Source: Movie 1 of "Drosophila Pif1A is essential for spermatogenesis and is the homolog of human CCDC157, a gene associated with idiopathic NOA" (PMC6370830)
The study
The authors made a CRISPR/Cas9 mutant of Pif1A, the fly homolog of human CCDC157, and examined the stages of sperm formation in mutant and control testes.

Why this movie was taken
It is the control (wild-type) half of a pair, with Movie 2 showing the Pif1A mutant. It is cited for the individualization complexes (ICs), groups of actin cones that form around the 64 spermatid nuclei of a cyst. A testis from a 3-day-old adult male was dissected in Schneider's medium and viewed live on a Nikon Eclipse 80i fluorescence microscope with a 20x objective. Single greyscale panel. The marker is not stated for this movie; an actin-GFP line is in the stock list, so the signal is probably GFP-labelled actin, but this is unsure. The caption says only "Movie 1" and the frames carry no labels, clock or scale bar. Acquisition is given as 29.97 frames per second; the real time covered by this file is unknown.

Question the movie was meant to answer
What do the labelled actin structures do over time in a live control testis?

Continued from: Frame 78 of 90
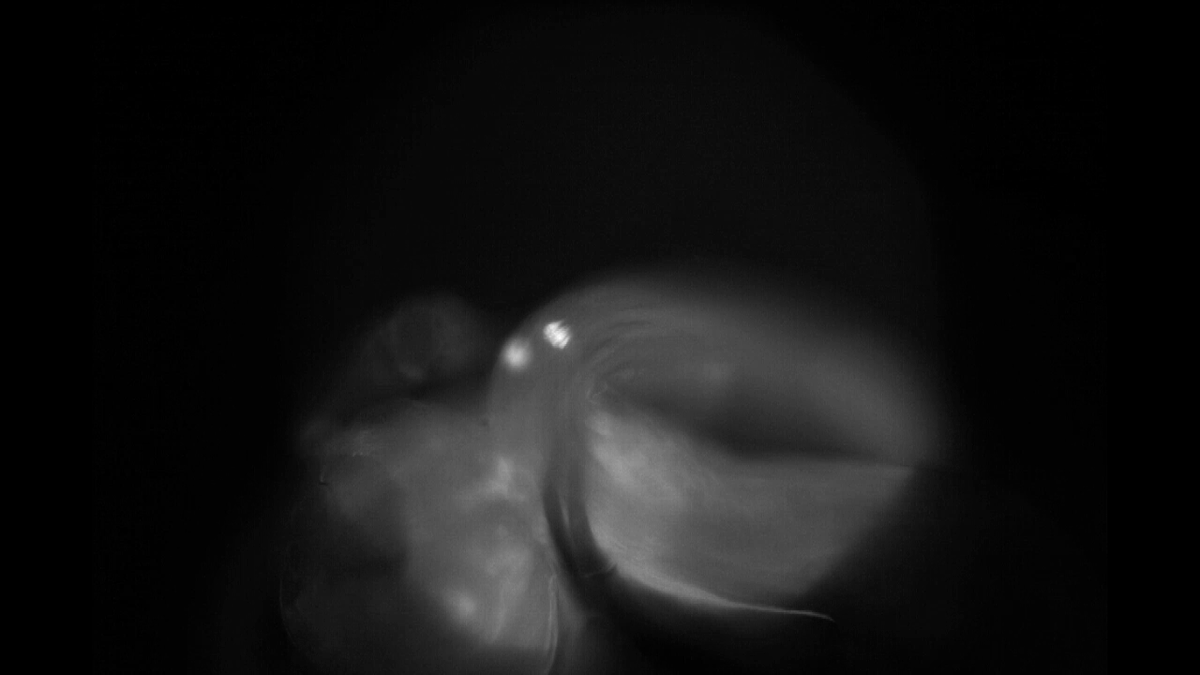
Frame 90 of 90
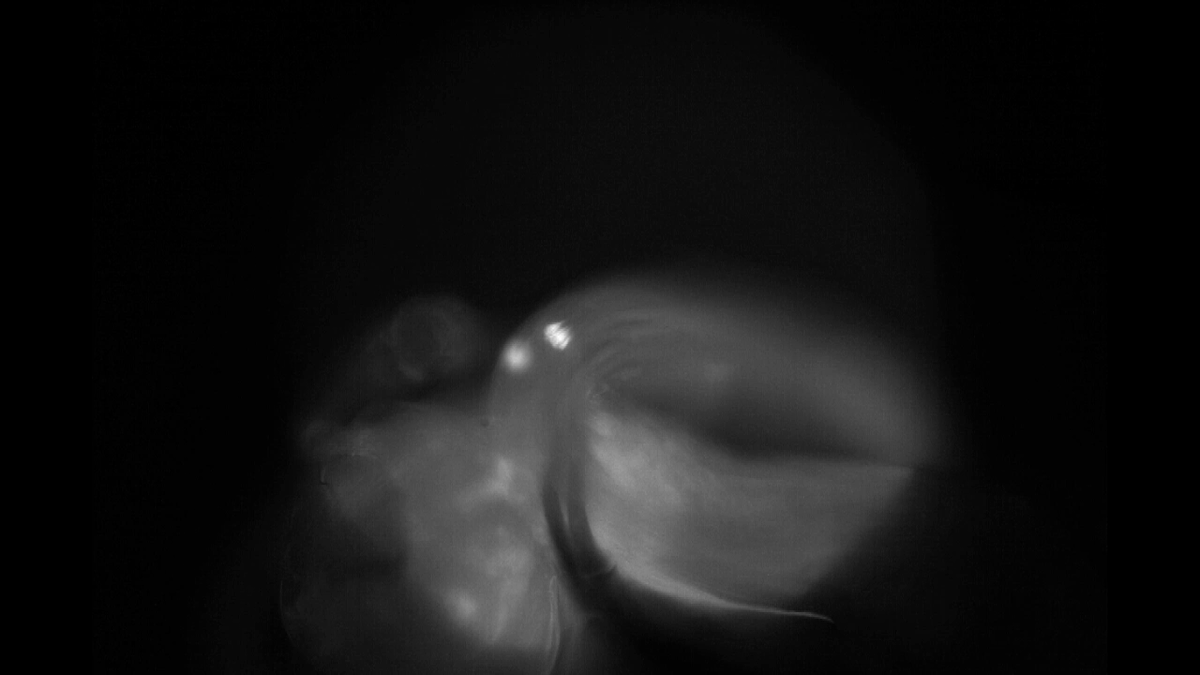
The movie ends with one of the largest swings of the tube's contents, although the presumed ICs gain almost no net ground. Both clusters run forward together to frame 85, then retreat by about 9% of a cluster's breadth for the softer one and 15% for the sharper by frame 88, and partly recover. Inner-limb texture advances and retreats with them, while the outer-edge speck barely moves. The bundles are therefore still being pushed to and fro, probably by the sheath, and the cones are not at rest.

Over the whole movie, both clusters moved the same way by about two-thirds of a cluster's breadth, in two main spells, before frame 19 and between frames 39 and 56. Inner-limb contents shifted less overall, by roughly 40% as much, so sliding explains part of this and cone travel may have contributed to the rest. Such travel is plausible only if this is a time-lapse.

The firmest result is cohesion. The sharper IC keeps its parallel streaks with no visible stragglers despite repeated pushing, so its sister cones stay together, a useful baseline for the mutant. Cytoplasm removal was not resolved.

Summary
In a *Drosophila* cyst, 64 sister spermatids mature as a syncytium. From other work, an actin cone forms on each nucleus, and the cones travel down the tails together as an IC, removing surplus cytoplasm and wrapping each sperm in its own membrane.

Here, two presumed ICs, probably from neighbouring cysts and marked by actin-GFP, swing back and forth together along the testis bend while drifting one way. Single swings reach about 15% of a cluster's breadth, and their frame-to-frame steps match closely (correlation about 0.95). Texture in the neighbouring inner limb of the coil slides in the same rhythm along its own axis, while marks on the tube's edge and inner bend do not. The contents of the tube are therefore sliding, probably pushed by the muscle sheath.

The net drift is about two-thirds of a breadth over 90 frames, mostly before frame 19 and between frames 39 and 56. Inner-limb contents drift roughly 40% as far, and the outer-edge speck about a quarter as far. Frame time is unknown; playback lasts about 3 seconds.

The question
Partly. The labelled structures stay compact, shuttle with the surrounding bundles and end further around the bend. Frames 13–15, 20–21, 39–43 and 83–88 show the reversals best; frames 1 and 90 show the net shift. The shift beyond that of the inner-limb contents, the curved paths and the trailing taper are compatible with cone travel along the tails.

Active travel is not shown. Cones should not retreat in step in two cysts, and nothing separates the remaining drift from uneven sliding or settling. In the companion *Pif1A*-mutant movie, presumed clusters also drift, smoothly and by up to roughly half a cluster, although other work reports that cones do not travel there (PMC8950383). A net shift of this order is therefore weak evidence.

Cohesion of the sharper IC is clear in frames 20, 33, 66 and 90. The softer IC resolves into two or three parallel bars only near the start, best at frame 8, and is then too blurred to judge. Removal of cytoplasm is not resolved.

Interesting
1. The two cysts' ICs advance and retreat together, and the inner limb moves with them. A shared push on the bundles is the best explanation; I am confident of the matching and the reversals, less so that the sheath muscle is the source. Insect culture media with nutrient supplements provoke testis peristalsis, and plain saline reduces it (PMC8689351), so repeating the movie in saline, with labelled muscle and tails and a clock, would test this.

2. The sharper IC keeps its size and packing while it is pushed to and fro. If its cones are also travelling, actin gain and loss must be balanced; if they are only carried, no turnover is needed. I am confident of the constancy but not of turnover. Photobleaching part of a cone would show whether actin is replaced.

3. The sharper IC's streaks taper behind a broad, dense side that faces the net drift, where other work places the front meshwork. I am moderately sure, as focus changes alter the streaks. Higher-resolution imaging with myosin VI, a front marker, would test whether the cones point the way they drift.

